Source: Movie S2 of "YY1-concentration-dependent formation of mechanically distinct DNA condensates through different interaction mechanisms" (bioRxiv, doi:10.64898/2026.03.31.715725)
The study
The authors use single-molecule DNA curtains to test how the human transcription factor YY1, at different concentrations and with different domains deleted, acts on long DNA. There are no cells: purified YY1 is added to λ-phage DNA (about 48.5 kb) in a flowcell. One end of each DNA is tethered through biotin–streptavidin to a fluid lipid bilayer; buffer flow lines the molecules up at a nanofabricated chromium barrier and stretches them.

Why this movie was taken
It is cited for the 10 nM YY1 condition, for comparison with 100 nM in another movie. Green is DNA stained with YOYO-1; no separate YY1 signal is shown. Imaging is by total internal reflection fluorescence microscopy. Single panel, with a printed clock from 0 to 600 s; 61 frames, so about 10 s apart if evenly spaced. No scale bar is visible in the frames seen. In the related experiment YY1 is added under 0.2 mL/min flow and the flow is then stopped; the exact flow timing in this movie is not stated. The concentration is taken from the text, not from a label.

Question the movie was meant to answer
How do the shape and arrangement of the DNA molecules behave over time with 10 nM YY1?

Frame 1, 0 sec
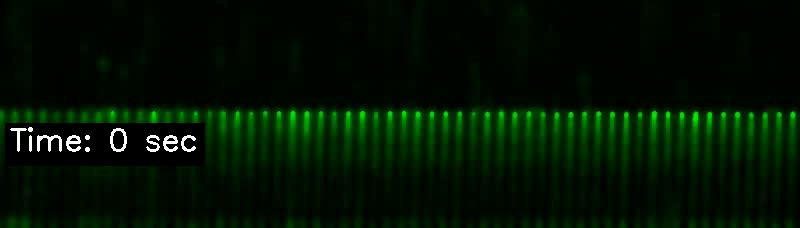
Each λ-DNA molecule here is a long, flexible polymer held by one biotin–streptavidin end to a fluid lipid bilayer. Flow carries the lipid-anchored ends to the chromium barrier and draws the rest of each molecule out downstream. YY1 binds DNA through four C-terminal zinc fingers, and other work links its self-association to enhancer–promoter looping. A protein like this could bridge distant sites within one DNA and shorten it, or bridge neighbouring DNAs and pull them together. The experiment asks whether 10 nM is enough to do either. YY1 itself is not visible, so its action must be read from the DNA shape that YOYO-1 reports.

At time zero the DNA forms an orderly curtain: regularly spaced, parallel strands run from anchored ends at the barrier, with no obvious merging between neighbours. The molecules are extended rather than collapsed into compact spots. YOYO-1 signal is strongest at the anchors and fades downstream, probably because the freer segments fluctuate and rise out of the shallow TIRF field, so the fade need not mean less DNA there. Some positions are brighter, perhaps because they hold several molecules. This frame cannot show whether YY1 has already arrived or how fast buffer is flowing.

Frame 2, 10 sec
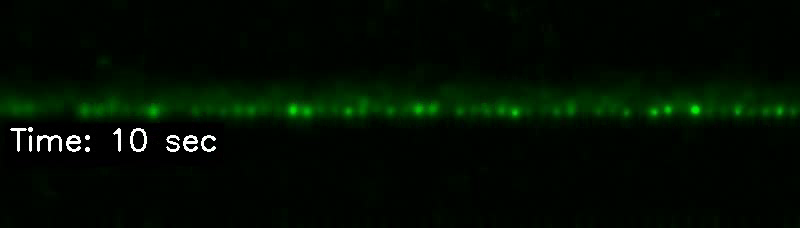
The DNA molecules have lost their stretched shape together, most simply because the flow stopped and each polymer recoiled toward its anchor. Within 10 s the downstream strands are gone along the whole curtain, leaving dots at the barrier and a diffuse haze on its upstream side. λ-DNA is known to relax entropically within about a second or so once drag is removed, so this collapse needs no YY1. Protein-driven compaction against flow would more likely shorten molecules progressively and unevenly, though YY1 could already be bound.

The haze probably comes from loose coils spreading upstream, perhaps helped by slight backflow or by lipid anchors now free to drift from the barrier. Overall YOYO-1 signal falls, plausibly because coils extend above the TIRF field. The brighter dots still sit at the former anchor positions, so neighbours have not clearly merged; they may be multi-DNA sites, surface-held DNA or YY1-compacted molecules.

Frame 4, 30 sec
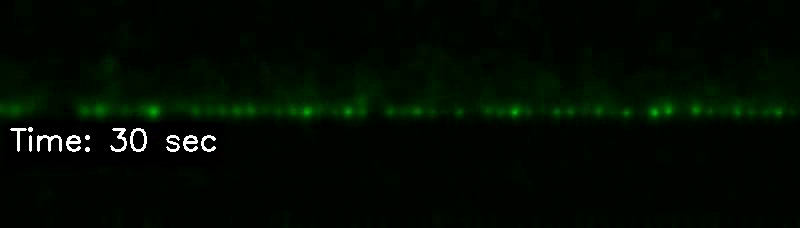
The DNA molecules that are free to move appear to be diffusing away from the barrier on their lipid anchors. The upstream haze, still a dense band at 10 s, thins by 20 s and by 30 s is a faint, patchy signal reaching further upstream. With no drag holding the anchors against the chromium, the fluid bilayer should let them wander back at roughly this pace, which favours anchor drift over simple coil recoil as the source of the haze. Coils rising out of the TIRF field, or some YOYO-1 bleaching, could add to the fading.

The dots at the barrier keep their positions, but several of the brightest dim sharply between 10 and 20 s while others barely change. Such uneven loss suggests that multi-DNA sites are shedding mobile molecules, while the remaining DNA is probably stuck to the barrier or surface. Neighbouring dots do not fuse and no bright aggregates form, so 10 nM YY1 shows no clear bridging or compaction yet.

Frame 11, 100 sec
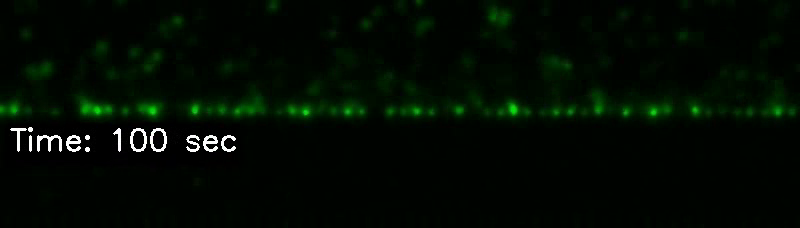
The DNA molecules now seem to be condensing into compact particles. The faint upstream haze of loose coils persists to about 50 s, apart from an early punctum or two, then resolves into discrete puncta that are many by 80 s and brighter by 100 s. Dots at the barrier also sharpen and brighten, with little lateral shift. Photobleaching could only dim YOYO-1, so this recovery means DNA is becoming denser or lying closer to the surface, and bleaching was not the main cause of the earlier fading.

Flow-stop recoil takes seconds, so a change over tens of seconds suggests a second process. YY1 probably accumulates on the DNA and bridges distant sites within each molecule, pulling the coil together. Coils settling onto the bilayer, or a focus shift, could look similar without a YY1-free control. Several puncta barely move between 80 and 100 s, hinting at slower drift or surface sticking. Many small, separate puncta favour compaction within molecules, though some close pairs leave bridging between DNAs possible.

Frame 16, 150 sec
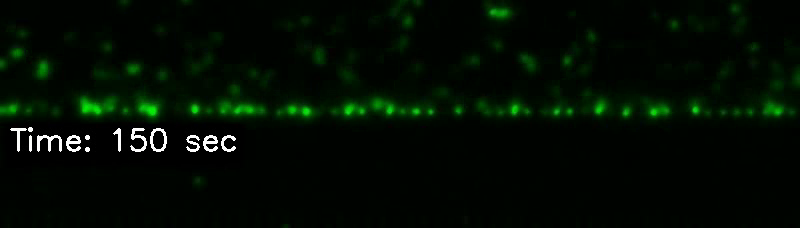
The DNA particles continue to condense, and some now join. Upstream of the barrier, the remaining haze clears between sharper, brighter puncta, so the slow compaction seen by 100 s is still under way. Many puncta change position between frames, so much of this DNA remains mobile on its lipid anchors. Near the left end of the curtain, two neighbours draw close from 110 s, touch by 140 s and form one elongated, brighter spot at 150 s. This suggests bridging between DNAs, probably by YY1 holding particles that meet by diffusion, though a chance overlap remains possible.

A bright upstream pair is the more secure case. It came from two separate puncta, the second arriving beside the first at about 80–110 s, and from 120 s they stay together as a two-lobed body. Its centre hardly moves, so at least one DNA may be held at the surface while the second is bridged to it. Joining is not general, since most barrier dots keep their spacing. A coil just upstream of mid-curtain leans onto a barrier dot from about 130 s, a possible early contact there. One isolated spot downstream of the barrier brightens in place, so merging cannot explain all the gain; compaction, settling or a focus shift could.

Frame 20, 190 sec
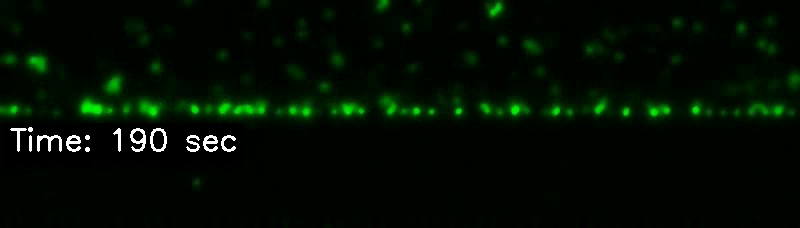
The mobile DNA particles continue to meet and join, making bridging between molecules more convincing. Near the left end of the curtain, two particles just upstream of the barrier are separate at 160 s, touch at 170 s, and form one compact, brighter body by 190 s. Loose DNA leaves the neighbouring barrier site at about the same time and may have been added. YY1 on one coil probably captures the other, then further contacts pull them together; chance overlap would more likely come apart again.

The elongated spot formed at 150 s stays as one body and takes in a third particle. That particle already lies apart at 150 s, sits alongside by 160–180 s, and merges by 190 s. The combined YOYO-1 signal then matches the sum of the two, so this is addition of DNA and not just compaction. The bright upstream pair tilts while remaining two-lobed around a nearly fixed centre, as expected for two linked coils pivoting on a held anchor. Most barrier dots keep their spacing, so joining is still local and seems limited by how often mobile particles meet.

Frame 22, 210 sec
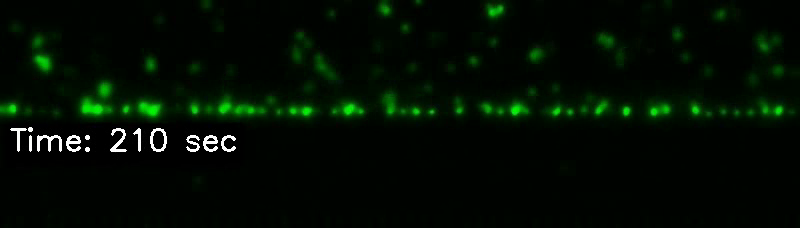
The joined DNA particles are holding together while they keep moving, which supports real bridging over chance overlap. The body formed near the left end of the curtain by 190 s drifts closer to the barrier and becomes rounder, without splitting. YY1 contacts probably keep forming inside it, pulling the DNA together, although rotation of an elongated body could also make it look rounder. The bright upstream pair changes its tilt again and bends while staying two-lobed, as expected for two compact coils linked flexibly and not fully merged.

Meeting does not always mean joining: a dimmer particle moves in beside the elongated left body but remains distinct at 210 s. Most barrier dots keep their places. An arch of DNA spanning neighbouring barrier dots near the right end is gone by 200 s, leaving separate dots, so some contacts or overlaps are short-lived. The isolated downstream spot dims abruptly at 210 s but can still be detected, so one frame cannot show whether it is detaching or only fluctuating in height within the TIRF field.

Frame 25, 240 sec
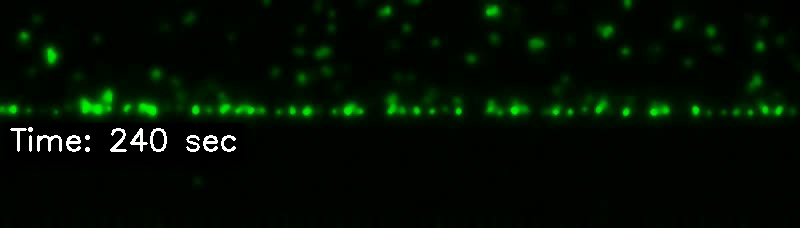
The DNA particles keep joining locally, and a mobile one now reaches DNA held at the barrier. The body that formed near the left end of the curtain by 190 s closes on the neighbouring barrier cluster by 220 s and connects to it at 230 s. At 240 s they still touch, but the body is again a distinct lobe above a narrower junction. YY1 has probably begun to bridge them, with few contacts so far; overlap within the optical blur is still possible.

The bright upstream pair draws together. From 220 s its two lobes close into a nearly round body, roughly a quarter shorter than at 130–170 s with its YOYO-1 signal unchanged. That fits further YY1 contacts pulling two linked coils into one, although a turn out of the image plane could also shorten it. The elongated left body drifts and turns as one unit, while the dimmer particle that came beside it moves away by 220 s and stays apart. The isolated downstream spot is visible again from 220 s, so it did not detach. Most barrier dots hold their spacing, so 10 nM YY1 has not caused curtain-wide joining.

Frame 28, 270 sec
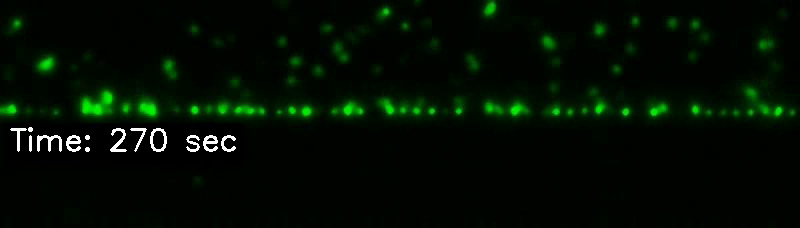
The mobile DNA particles keep pairing, and the link to barrier-held DNA now looks real. The body that reached the left barrier cluster by 230 s stays in contact through 270 s and hardly moves, whereas free particles nearby wander. YY1 contacts probably hold it there, though sticking to the barrier or surface would also stop its motion. It remains a distinct lobe, so capture has not led to full coalescence.

Just upstream and to the right of that cluster, two separate particles at 250 s meet by 260 s; at 270 s they are still together as a two-lobed pair, now turned more upright. That fits a fresh, flexible bridge, but one later frame cannot exclude overlap. Near the right end, a loose, shape-changing DNA particle drifts down to the barrier dots and touches them by 270 s. The elongated left body turns and drifts without splitting. Most barrier dots keep their spacing, so joining still depends on chance encounters of mobile DNA.

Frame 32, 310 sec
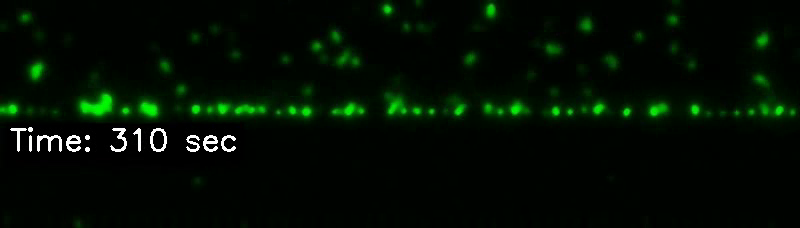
The DNA body captured at the left barrier cluster is in closer contact with it, but this does not yet show that they are merging. The junction, clearly dimmer than either partner at 270 s, fills in by 290 s, and at 310 s lobe and cluster form one continuous, curved mass. A similar smooth outline appeared at 230 s and opened again at 240 s, and the mass has not rounded up. YY1 has probably bridged the two DNAs flexibly, so that the lobe can swing down against the cluster. Added contacts along the interface would look the same, and the signal here is near the display ceiling, which hides boundaries.

Elsewhere, the bright upstream pair has become a single compact oval, without the two lobes it showed until 210 s, and its YOYO-1 signal is about the same. This fits two bridged coils condensing into one body. Other encounters fail. The pair just upstream and to the right of the left cluster separates by about 290 s, so that contact was short-lived or only overlap, and the loose particle that touched the barrier dots near the right end moves back upstream. The elongated left body keeps turning as one unit, and most barrier dots hold their spacing.

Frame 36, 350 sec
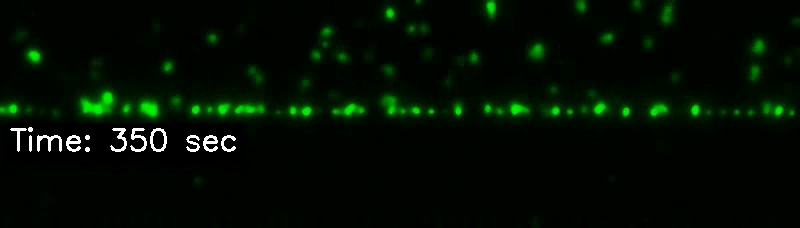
The DNA body captured at the left barrier cluster swings open again without letting go. The smooth curved mass seen at 310–320 s resolves by 340–350 s into a rounder lobe on a narrower junction, much as it looked at 240–270 s. YY1 probably keeps a bridge here while each DNA stays a separate compact coil, and lipid or surface anchoring may resist further merging.

Near the right end, two upstream particles come together by about 320–330 s and move as one elongated body through 350 s, a plausible new bridge. Another pair nearby draws closer but stays distinct. The elongated left body alternates between rounder and longer outlines, so its compact look at 350 s is probably tumbling, not fresh compaction. Most barrier dots hold their spacing, so with 10 nM YY1 bridging remains local and incomplete.

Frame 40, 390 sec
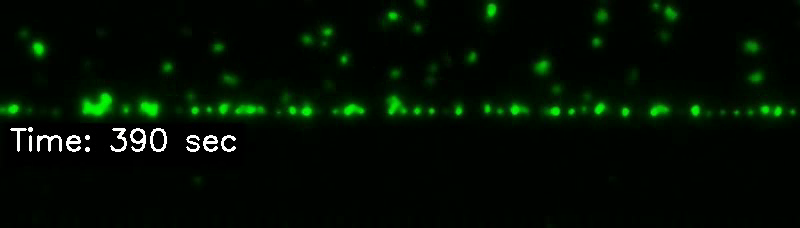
The DNA system is changing less: most DNA stays as compact, separate particles, while a few held contacts flex. The lobe captured at the left barrier cluster still has a narrow junction at 360 s, then blends into a continuous curved mass from 370 to 390 s. Because it took this shape around 310–320 s and lost it again, the two DNAs are probably joined by a flexible YY1 bridge that swings and tightens reversibly. Steady coalescence should not have reversed, though sticking to the barrier could also hold the lobe.

At mid-curtain, a contact with barrier-held DNA tightens. A loose coil has leaned or stood on this barrier dot since about 130 s, and from 350 to 390 s it draws down into a brighter, more compact mass beside it. This fits added YY1 contacts inside a long-held link, although the coil could also be DNA anchored at that same site. The elongated left body drifts as one mostly rounded unit. Near the right end, the joined body remains bright beside dimmer neighbours, and the nearby pair stays separate. Most barrier dots hold their spacing, so bridging at 10 nM remains local.

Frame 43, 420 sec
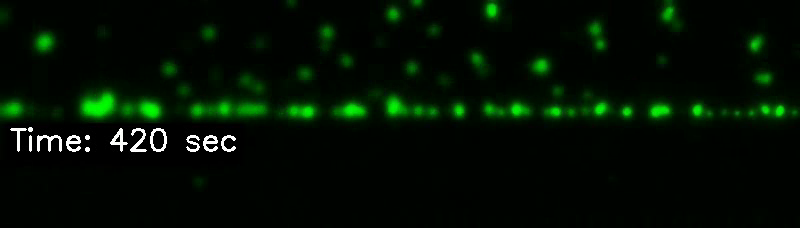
The DNA stays close to steady: existing contacts persist while new encounters are still rare and mostly weak. The body captured at the left barrier cluster keeps its continuous curved outline through 420 s. It may still swing open as it did before, so this is not yet stable coalescence. The apparent swelling and blending of left-hand barrier dots at 420 s is probably focus loss, because fixed and mobile DNA there blur together, so it is not new bridging.

The mid-curtain particle remains against barrier-held DNA, leaning and then straightening, which strengthens the case for a flexible YY1 bridge, although surface sticking could also hold it. Right of centre, two upstream particles close in from 390 s, touch by 410 s and remain an adjacent two-lobed pair at 420 s, a possible new contact. Another pair left of mid-curtain approaches at 400 s but separates by 410 s. At 10 nM, contact still does not ensure capture.

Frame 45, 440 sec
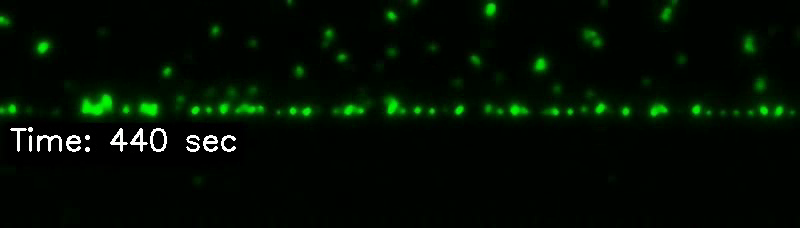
The DNA remains near steady state, with compact coils held in a few flexible contacts and no clear new joining. Left-hand barrier dots that blurred together at 420 s resolve again into separate points at the same positions by 430–440 s. This confirms that their apparent blending was focus loss, so the sharpening is not new compaction either.

The pair right of centre now looks more like a real link: its two coils drift together and turn between 420 and 440 s, staying adjacent yet two-lobed. A few YY1 contacts probably tether them without merging them, though 30 s of contact is still short. The mid-curtain particle stays against barrier-held DNA and leans upstream again, so it pivots rather than lying rigidly stuck. The lobe on the left cluster also persists, and the sharper view shows bumps within the joined mass, arguing against full coalescence. Small coils just upstream of the barrier pass near their neighbours without joining.

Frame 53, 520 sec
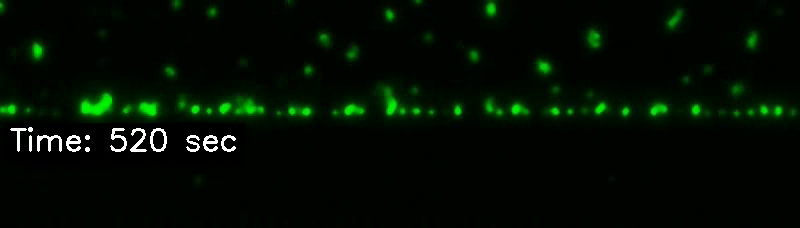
The mobile DNA coils have slowed markedly while keeping the contacts they already had. Upstream puncta that moved about half an anchor spacing per 10 s at 130–200 s now move about a sixth. The brightest slow most: the elongated left body, which wandered freely until about 430 s, then stays almost in place. Several bilayer anchors per joined particle would add drag, but slowing also comes to bodies that gain no visible partner, so growing attachment to the surface, perhaps through YY1, is at least as likely. Slower diffusion also makes new meetings rarer.

The pair right of centre turns and bends without separating through 520 s, about 110 s after first touching, making chance overlap unlikely. At mid-curtain, a dim, loose coil approaches the barrier-held DNA by 480 s, reaches it by 490 s and remains above it at 520 s, a possible third member of that contact. Left of mid-curtain, another loose coil settles at a nearly empty barrier position at about 490–500 s and stays. A small coil near there touches a barrier dot at about 470 s but is apart by 510 s, and one near the right end approaches the barrier and wanders off. The lobe on the left cluster stays joined without rounding up. Most barrier dots hold their spacing, so there is still no curtain-wide clustering.

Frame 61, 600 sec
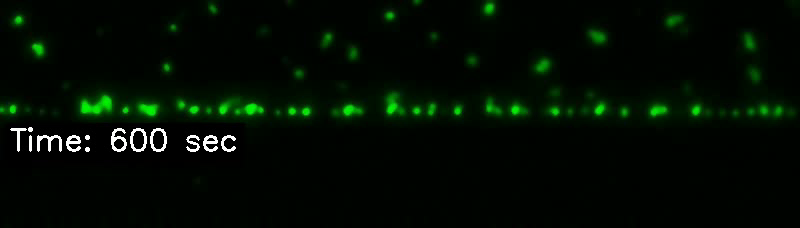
The DNA ends the movie as mostly separate compact coils, now nearly stationary, with a minority in lasting contact. The pair right of centre turns repeatedly without parting, about 190 s after first touching, and keeps its two lobes. The elongated body near the right end, joined since about 330 s, also turns without splitting. A physical link, plausibly a YY1 bridge, is likely in both. The bright upstream pair, by contrast, remains a single compact body. The left cluster keeps its captured lobe, but separate bumps are clearer by 600 s, again arguing against coalescence there.

Other contacts are less settled. At mid-curtain, the dim lobe that stood above the barrier-held DNA folds in or shortens by 560 s. The loose coil that settled left of mid-curtain near 500 s is now a compact dot at its barrier position, a lasting capture or surface attachment. Nearby, loose DNA beside a barrier dot lifts away by 570 s, and faint DNA lies between neighbouring dots again at 600 s. A small coil just right of the mid-curtain contact settles against a barrier dot from about 570–580 s, too recently to call capture.

Most barrier dots keep their spacing after 600 s, so 10 nM YY1 gives no curtain-wide clustering. Attributing the condensation to YY1 still needs a YY1-free control, and renewed flow would test whether the coils resist stretching.

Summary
Each λ-DNA is a flexible polymer tethered by one end to fluid lipid. At 0 s, flow holds the molecules as parallel, extended strands at the barrier. By 10 s they have recoiled together, most simply because flow stopped, and by 30 s mobile molecules appear to diffuse upstream on their anchors. The diffuse coils resolve into discrete puncta, which are numerous by 80–100 s and sharper and brighter through 150 s. This is slower than elastic recoil. In other single-tethered curtains, DNA recoils out of the evanescent field when flow stops (PMC12175710), so its return as bright puncta near the surface suits protein-driven compaction. YY1 bridging distant sites within each DNA is a plausible cause, although coil settling and a focus shift could contribute.

Mobile particles also meet. A bright upstream pair forms by 120 s and draws into one compact body between 220 and 290 s. Near the left end, one body takes in another particle by 190 s, and a second body contacts the barrier cluster by 230 s and stays to 600 s with a junction that opens and closes. A body near the right end is joined from about 330 s, and a pair right of centre from about 410 s, while several other encounters separate. Upstream particles slow strongly, most clearly after about 440 s. Most barrier dots remain spaced throughout.

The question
With the 10 nM YY1 stated in the text, DNA goes from extended strands (0 s) to loose coils (10–50 s) and then to compact, mostly separate puncta (80–150 s). A minority join locally from about 100 s onward, and several of these contacts last to 600 s. The curtain never clusters as a whole: about half the curtain's signal stays at the barrier to the end. In the companion movie assigned to 100 nM, that share falls to roughly a tenth by 100 s, as DNA gathers upstream into large, irregular clusters. The 0, 150, 270, 390 and 600 s frames show the sequence here.

The movie answers the descriptive question clearly, but YY1's role only partly. YY1 is invisible, there is no YY1-free control, and flow timing is unstated. The comparison supports a concentration effect, but this movie cannot separate YY1 bridging from surface adhesion.

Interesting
1. Upstream DNA loses mobility. The typical move in 10 s falls from about half an anchor spacing (130–200 s) to about a sixth (440–600 s), and the brightest particles slow most. The bright upstream pair hardly travels from 130 s on. Joined particles have more anchors and so more drag; YY1 might also attach DNA to the surface, or anchors might meet bilayer defects. High confidence in slowing, low in its cause; track particles with and without YY1, and measure lipid FRAP.

2. Contacts have different outcomes. The upstream pair shortens by about a quarter to a third and loses its two lobes, while the left lobe and the pair right of centre flex or turn for minutes without rounding up. Few bridges between stiff coils, or anchors held apart, could stop the second kind from merging. Moderate confidence for linkage, low for YY1 as its cause. Image labelled YY1 at junctions, restore flow, and test domain deletions.

3. Upstream puncta become fewer and brighter: roughly 54 detected at 150 s and 25 at 600 s, with a typical signal more than doubled and a similar summed signal. One merger near the left end keeps the sum of its two parts, so joining contributes, but further condensation, escape from the field, bleaching and missed dim puncta could too. Moderate confidence; mix DNAs of two colours to count molecules per particle.

